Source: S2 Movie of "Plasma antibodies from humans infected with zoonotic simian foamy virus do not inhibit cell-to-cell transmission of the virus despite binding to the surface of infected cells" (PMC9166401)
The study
The authors study how simian foamy viruses, retroviruses that can pass from apes and monkeys to humans, are transmitted between cultured cells, where the viral envelope protein (Env) is located, and how plasma antibodies from infected people act on virus and infected cells.

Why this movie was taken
It is part of the live-imaging description of infected cultures. HT1080 cells (human fibrosarcoma) infected with CI-PFV-GFP, a replicating laboratory-adapted foamy virus carrying GFP fused to Env, were mixed with uninfected HT1080 cells to give about 5% GFP-expressing cells, and seeded at 3000 cells per well in a 96-well plate. Grey is phase contrast (all cells); green is GFP, marking cells that express the tagged viral protein. Single panel, x4 objective, IncuCyte device, one image per hour for 4 days, played at 4 frames per second. The printed clock runs from 0d 0h to 4d 0h; the printed field is 4.34 x 3.25 mm, with a 1 mm scale bar.

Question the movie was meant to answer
How do infected and uninfected cells move, change shape and interact over four days, and what happens to the GFP signal in the culture?

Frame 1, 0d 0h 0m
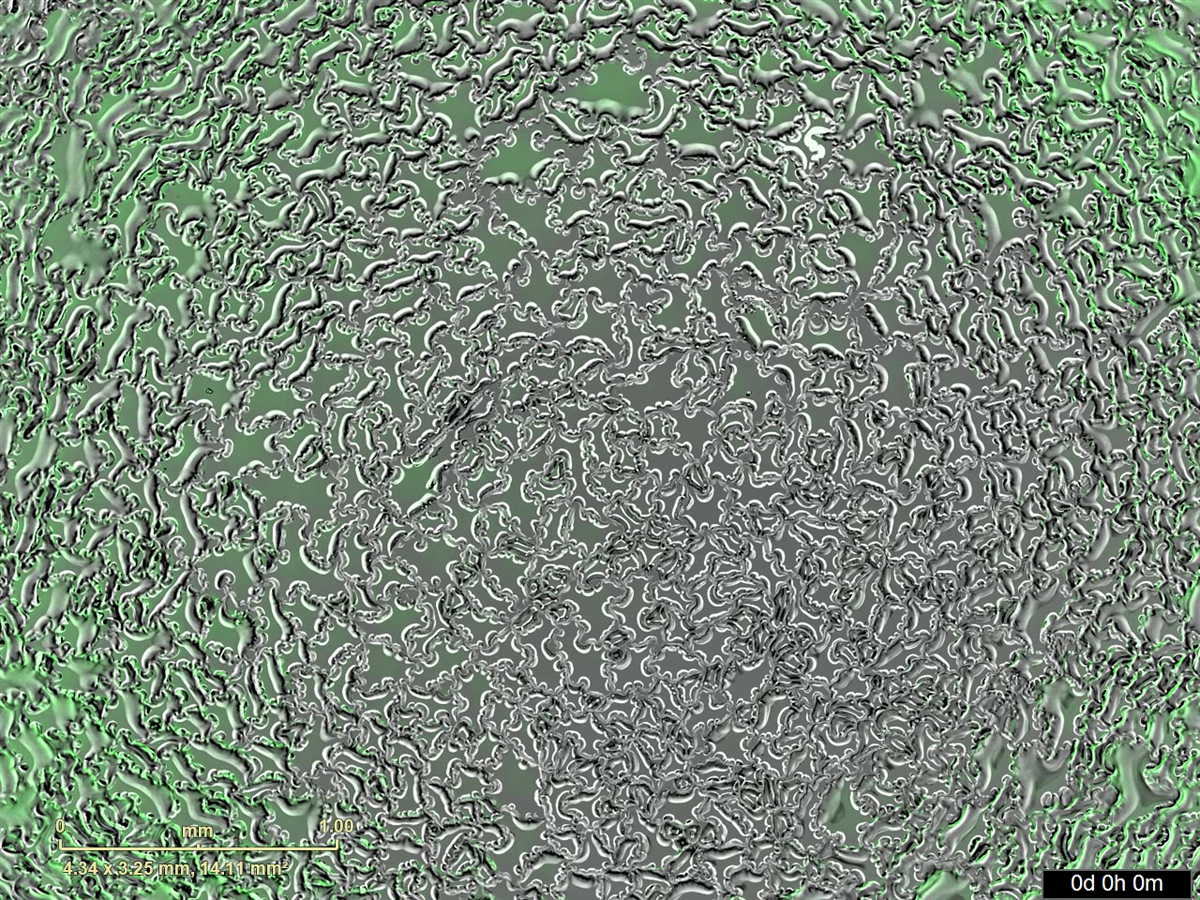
The system is a mixed culture of HT1080 fibrosarcoma cells, motile and fast-dividing, in which about one in twenty expresses GFP-tagged foamy virus Env and the rest are potential new hosts. In infected cells, integrated provirus drives synthesis of viral proteins. From other work, Env is needed for particle release and for entry, and Env at the surface can fuse a cell with its neighbours into a multinucleated syncytium. Foamy virus also generally needs its host to divide before the genome can integrate, so a proliferating line suits it. The movie asks whether Env expression passes to neighbours by released virus, by contact or by fusion, and whether infected cells keep moving, divide or die.

The cells' starting state cannot be read here. At this seeding density roughly 1,300 cells should lie in the field, freshly settled and probably still round and about 15–20 µm across. Instead, smooth curved bodies, many 100 µm or longer, fill the view; they are probably condensation on the plate, hiding the cells. The diffuse fluorescence, strongest toward the field's edges and present in the gaps, resolves no individual cells, so it is better treated as background than as widespread Env expression.

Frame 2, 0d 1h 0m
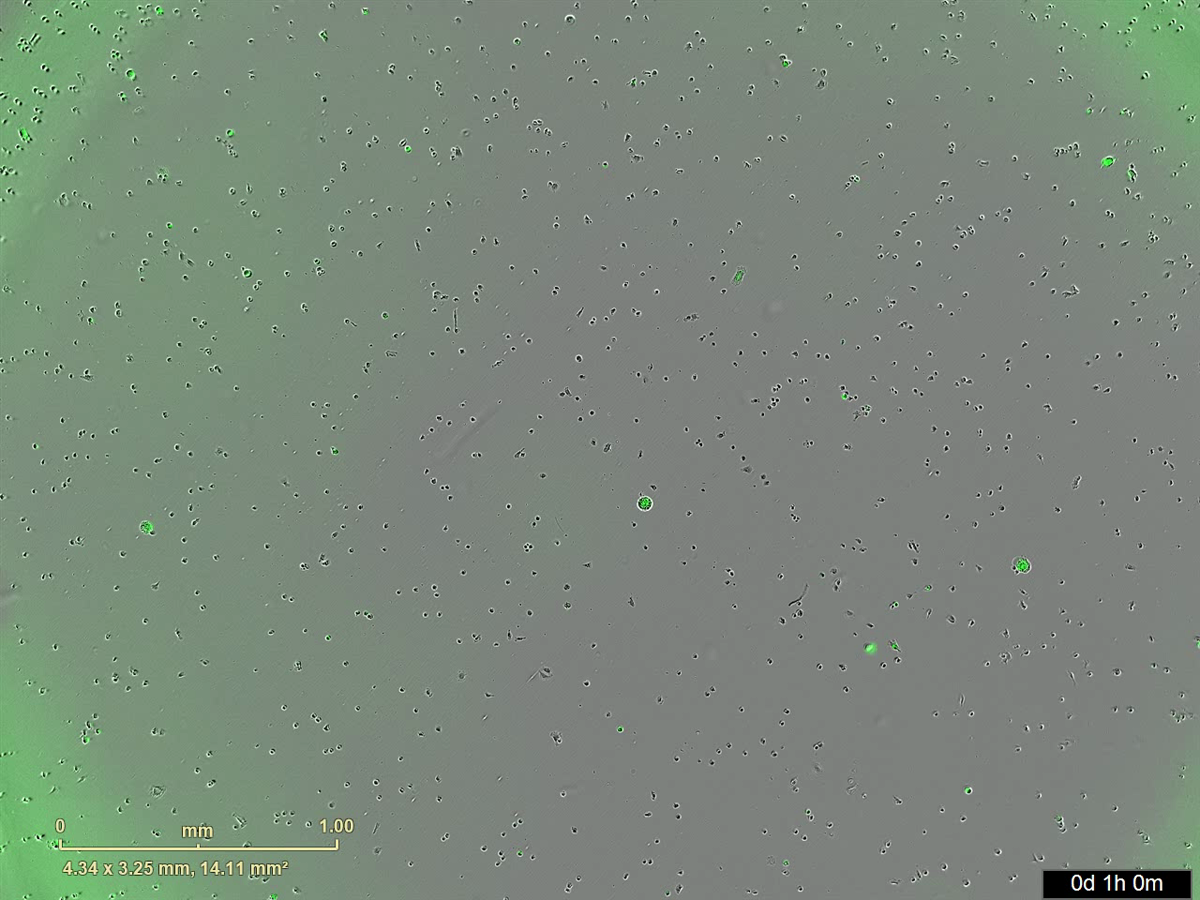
The cells have settled and are only beginning to attach. Now that the condensation suspected earlier has cleared, hundreds of separate, mostly round cells about 20 µm across are spread over the well floor. Only a few are elongated, so most have probably not yet built the integrin adhesions and actin protrusions needed to spread and crawl.

Env-GFP marks scattered individual cells, a small minority as the mixing ratio intended; the smooth glow toward the well's edge follows no cells and remains background. Most positive cells are of ordinary size, but at least three are rounded bodies about 50 µm wide. A sphere that wide holds roughly 15 times the volume of its neighbours, so these are probably syncytia made by Env-driven fusion in the infected culture before mixing, although tight clumps of cells could look alike at this magnification. One hour is too short for new infection to yield Env-GFP, so these cells represent the starting inoculum. Most other cells lie apart, leaving few contacts for fusion yet.

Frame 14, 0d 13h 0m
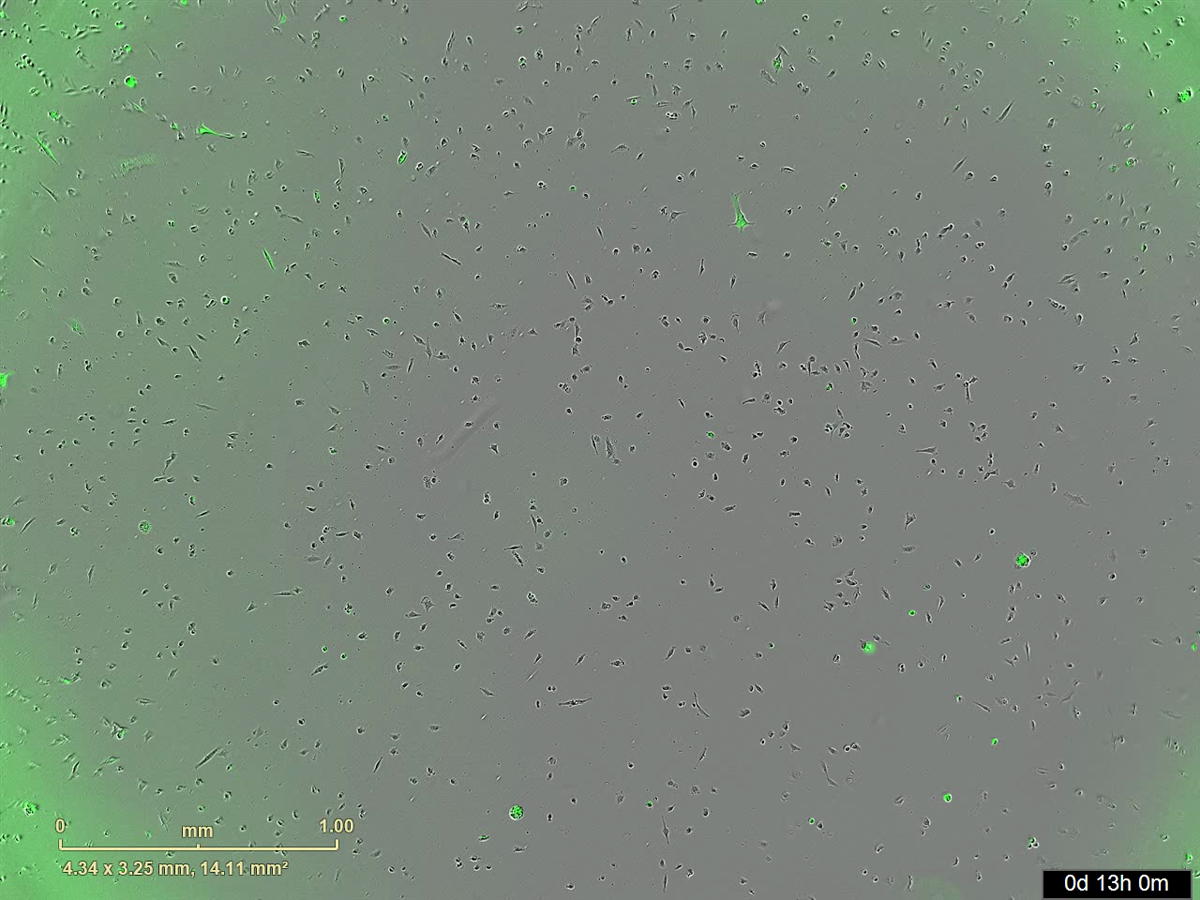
The HT1080 cells have attached, spread and begun to migrate: most were still round through the first several hours, but by 9–13 h many are spindles with narrow protrusions, which probably reflects integrin adhesion and actin-driven polarisation. Their positions have reshuffled while their density looks much the same, so proliferation has added little so far.

Env expression does not prevent this. Several Env-GFP cells also elongate, and one positive body, about 50 µm long at 1 h, wanders upward across the well and ends as a tapered shape over 100 µm long. It could be a spreading syncytium or cells packed together.

The three large round bodies behave differently. Two stay put and round, one with faint signal, suggesting poor adhesion or loss of viability. The third stays round yet travels about 1.2 mm, roughly 100 µm per hour, so it may be crawling or drifting loosely attached. Env-positive cells remain a minority, with no clear fusion or spread of infection yet.

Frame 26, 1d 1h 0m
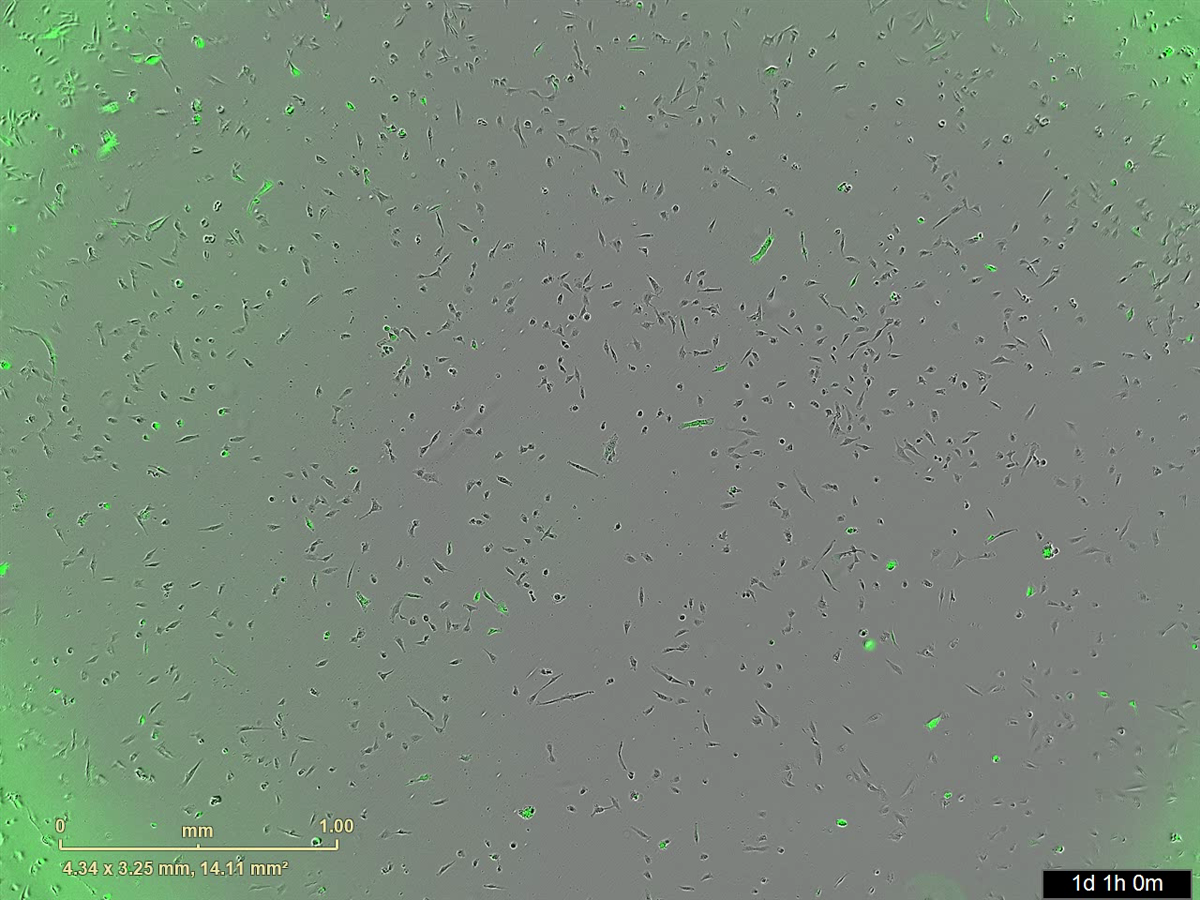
Most HT1080 cells have now polarised into spindles and keep crawling; their density rises only modestly, so contacts remain limited. Env-GFP cells are more numerous, mostly small and scattered. Division of infected cells, brightening of faint ones and the first new infections could each contribute; after about a day, a first round of new Env expression is plausible but not shown.

Some infected cells become much larger. Near the well's centre, a compact Env-GFP cell is by 25 h a body about 120 µm long. Another, a thin spindle at 13 h, rounds up, then respreads to about 130 µm while moving steadily upward at roughly 20 µm per hour. Fusion with neighbours may explain this, but simple spreading could too, and no merger is resolved.

The earlier tapered body alternately contracts and elongates as one unit, favouring a syncytium over a packed clump. The formerly fast round body slows to under 10 µm per hour and becomes irregular, probably having anchored or begun to deteriorate.

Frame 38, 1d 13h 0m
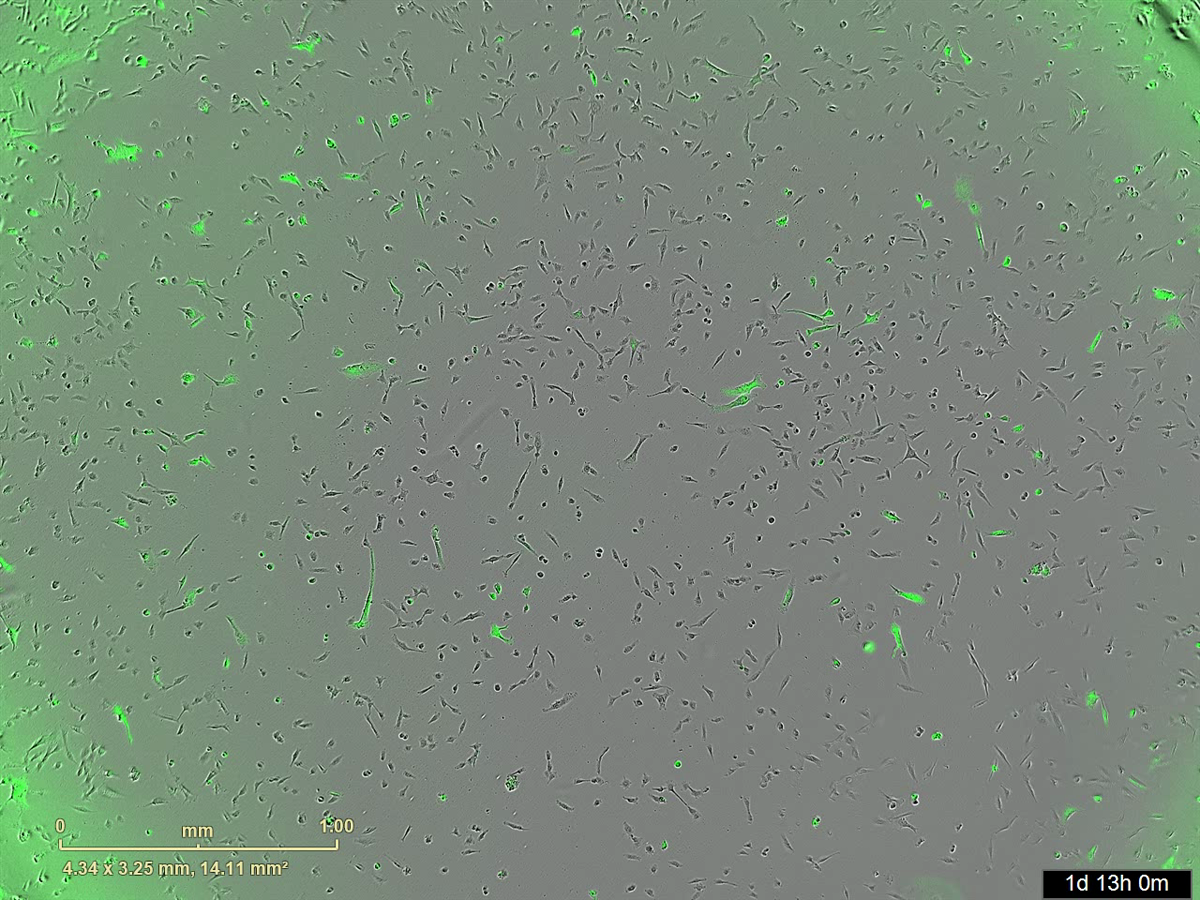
Infection now appears to be spreading. Between 25 and 37 h the HT1080 cells increase about 1.5-fold, making contacts more frequent, while the area carrying Env-GFP rises nearly threefold. Division of infected cells alone explains this less well, so new infections probably contribute, alongside enlargement and brightening of positive cells.

Env-driven fusion gains its best support so far. Left of centre, two Env-GFP bodies stand apart at 27–28 h, touch at 29 h and by 30 h look like one broad, granular, weakly fluorescent body, which stays large and moves as one through 37 h. Membrane merger and nuclei remain unresolved. Contact is not enough by itself: near the centre the enlarged body lies against another Env-GFP body from about 34 h, yet two outlines can still be made out. Another positive cell stretches to roughly 350 µm, so giants can extend long protrusions.

The tapered body elongates to over 200 µm at 29 h and rounds up by 31 h, but it does not respread. By 34–35 h it is an immobile, lobed mass ringed by small fragments, so this giant has probably died, perhaps after a failed division. The bright stationary sphere remains inert.

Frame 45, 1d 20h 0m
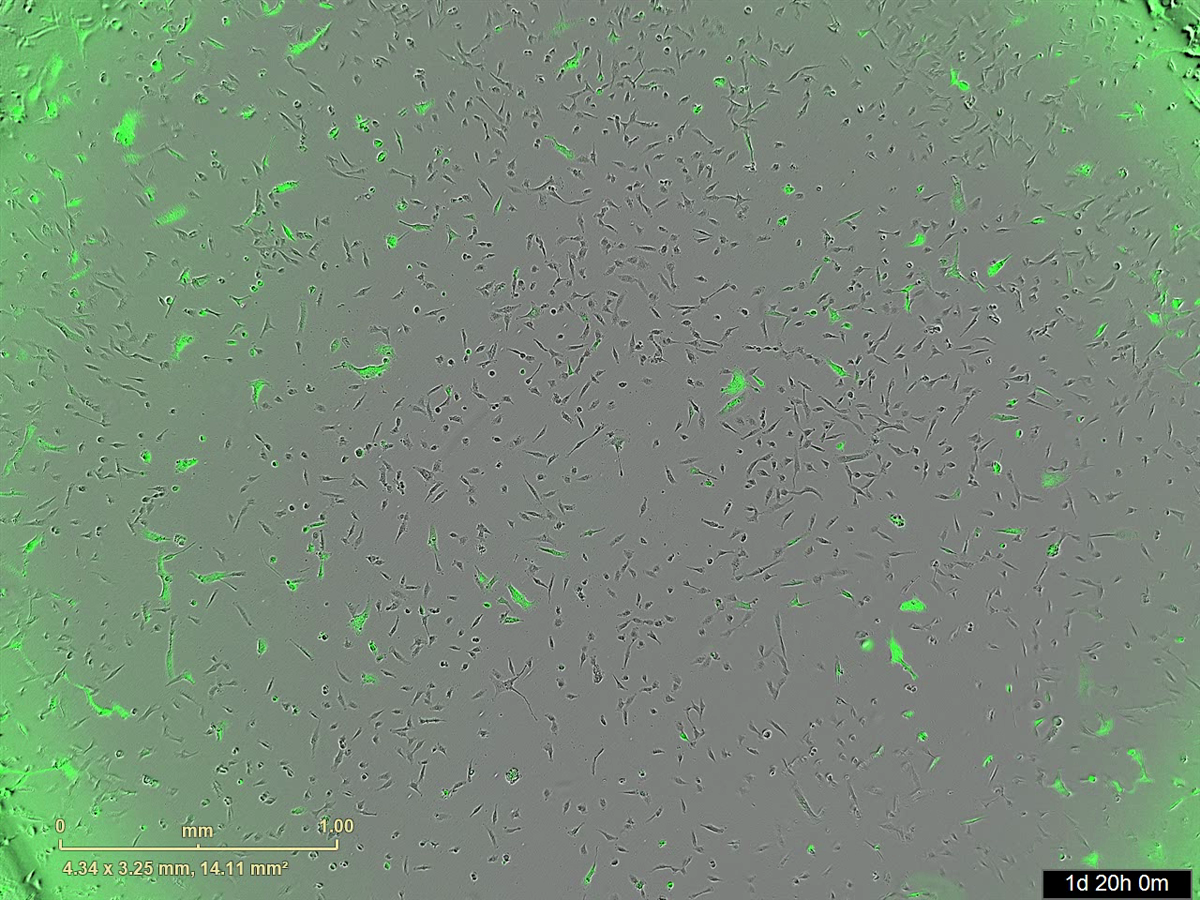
The largest Env-GFP bodies are alive and mechanically active, repeatedly extending and retracting within hours, which suggests that their adhesions and actomyosin cortex still work despite their size. The 350 µm giant pulls most of its mass into a body of roughly 100 µm by about 40 h. The broad granular body left of centre passes through star-like, rounded and elongated shapes to a crescent nearly 200 µm across, moving as one unit even when a second positive cell abuts it at 43–44 h. This supports a syncytium, although nuclei are unresolved.

Contact alone does not guarantee fusion. The two central bodies part by 39–40 h; one then becomes a smooth sphere about 50 µm wide at 41–42 h and has flattened again by 43 h. Mitosis without a visible split, or a brief loss of grip, would explain that. Likewise, two bright bodies beside the inert sphere reach toward each other, appear to touch and draw apart. Membrane apposition may be too brief, or Env too weakly fusogenic, in most encounters. The collapsed giant, once tapered, stays a motionless lump, as expected of a dead cell.

Sizeable Env-positive bodies become more common, especially toward the left side, through infection, growth and some fusion, but most of the proliferating cells remain without visible Env-GFP.

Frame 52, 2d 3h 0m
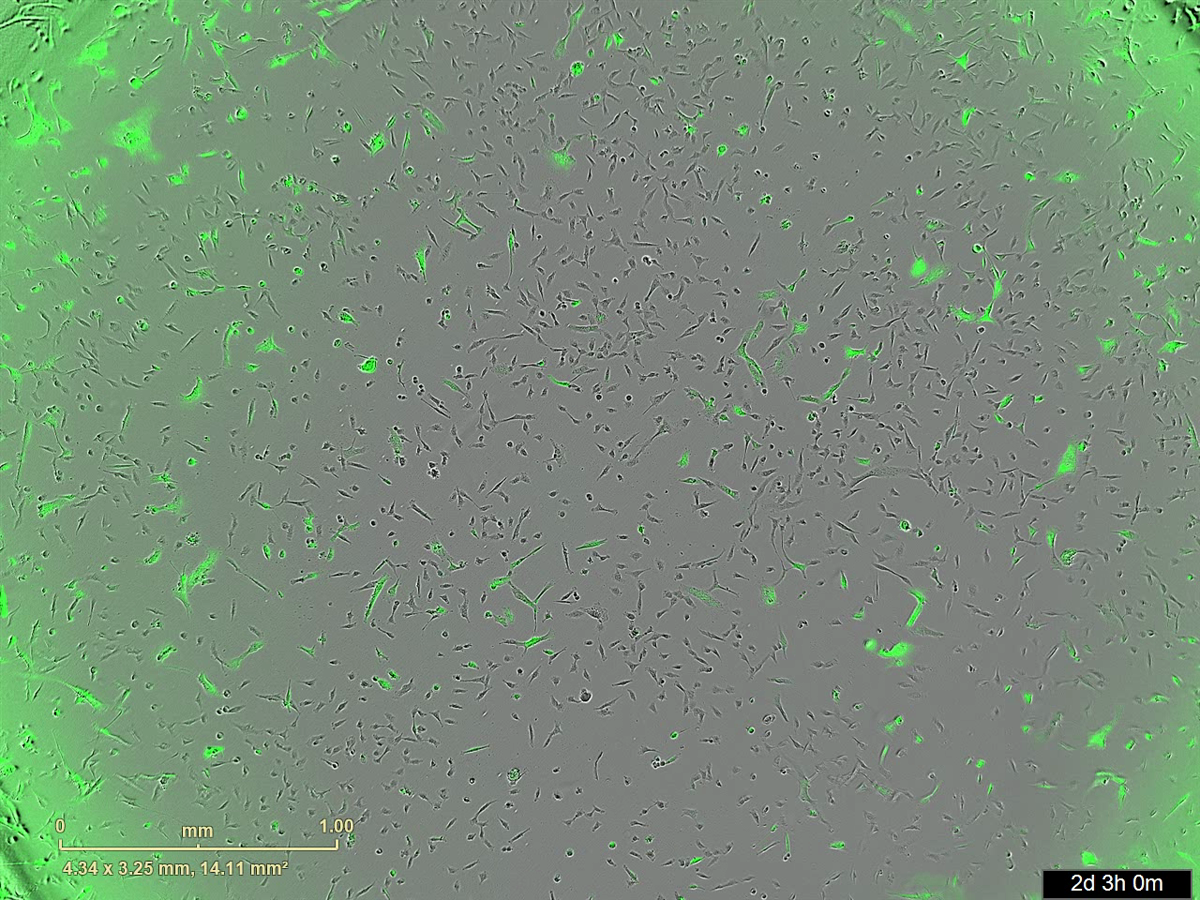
Env-positive giants diverge in their mechanics over these seven hours. The granular body left of centre, the crescent of the last note, straightens, becomes star-like at 46 h and holds a long process at 48 h, then withdraws into a compact, rounded form about 60–65 µm across by 50–51 h. It probably loosened its adhesions and tightened its cortex. It has rounded and respread before, so this is not yet evidence of death, and attempted mitosis is also possible. Near the upper left edge, another Env-GFP body does the opposite, flattening by 48 h into a star nearly 200 µm wide that stays put, as expected for strong adhesion.

The two bright bodies beside the inert sphere touch again around 46 h and are rounded next to each other at 48 h. Each then flattens again, the lower by 49 h and the upper by 51 h, and they remain distinct. Rounding in these giants is therefore reversible, and repeated contact without a lasting merger strengthens the view that Env-driven fusion is inefficient here.

Env-GFP cells continue to become more common, including large ones on the right side. Division and new infection both remain plausible, while most cells still lack visible Env.

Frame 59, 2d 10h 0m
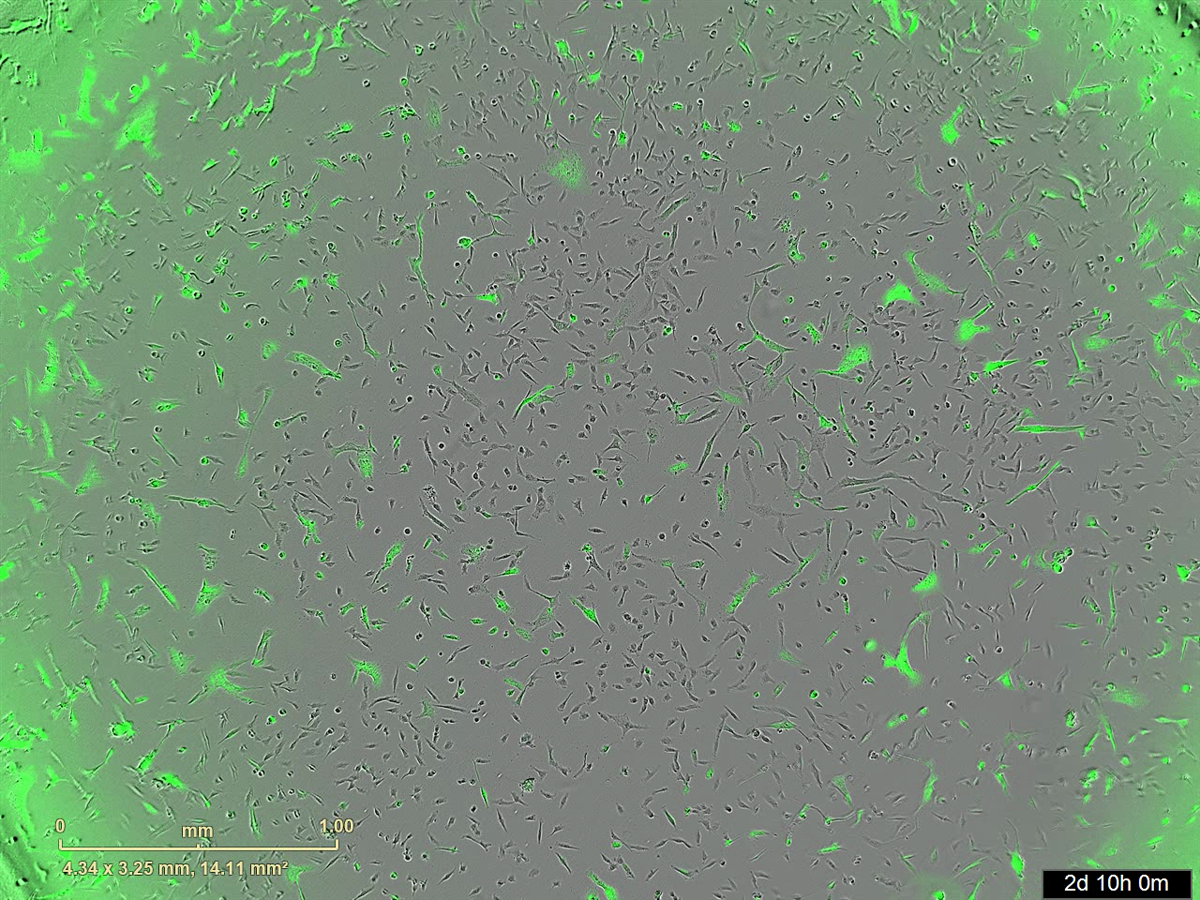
Large Env-GFP bodies can be pulled apart as well as enlarged. The tailed giant right of centre stretches steadily from about 51 h, reaching nearly 400 µm by 56 h, then by 57 h gives way to two separate positive spindles, each over 200 µm long, which stay apart at 58 h. Opposing traction at its ends probably tore a thin bridge, a division without mitotic rounding. However, two closely apposed cells sliding apart would look much the same, so size alone does not prove a syncytium.

Beside the inert sphere, the upper bright body draws into a rod and then a fine strand reaching the lower body, lasting several hours. This could be a retraction fibre or a cytoplasmic bridge; whether their contents mix is not resolved.

Env-GFP cells increase across the field, including new broad forms at lower left, as infection and proliferation continue together. Most cells still lack visible Env.

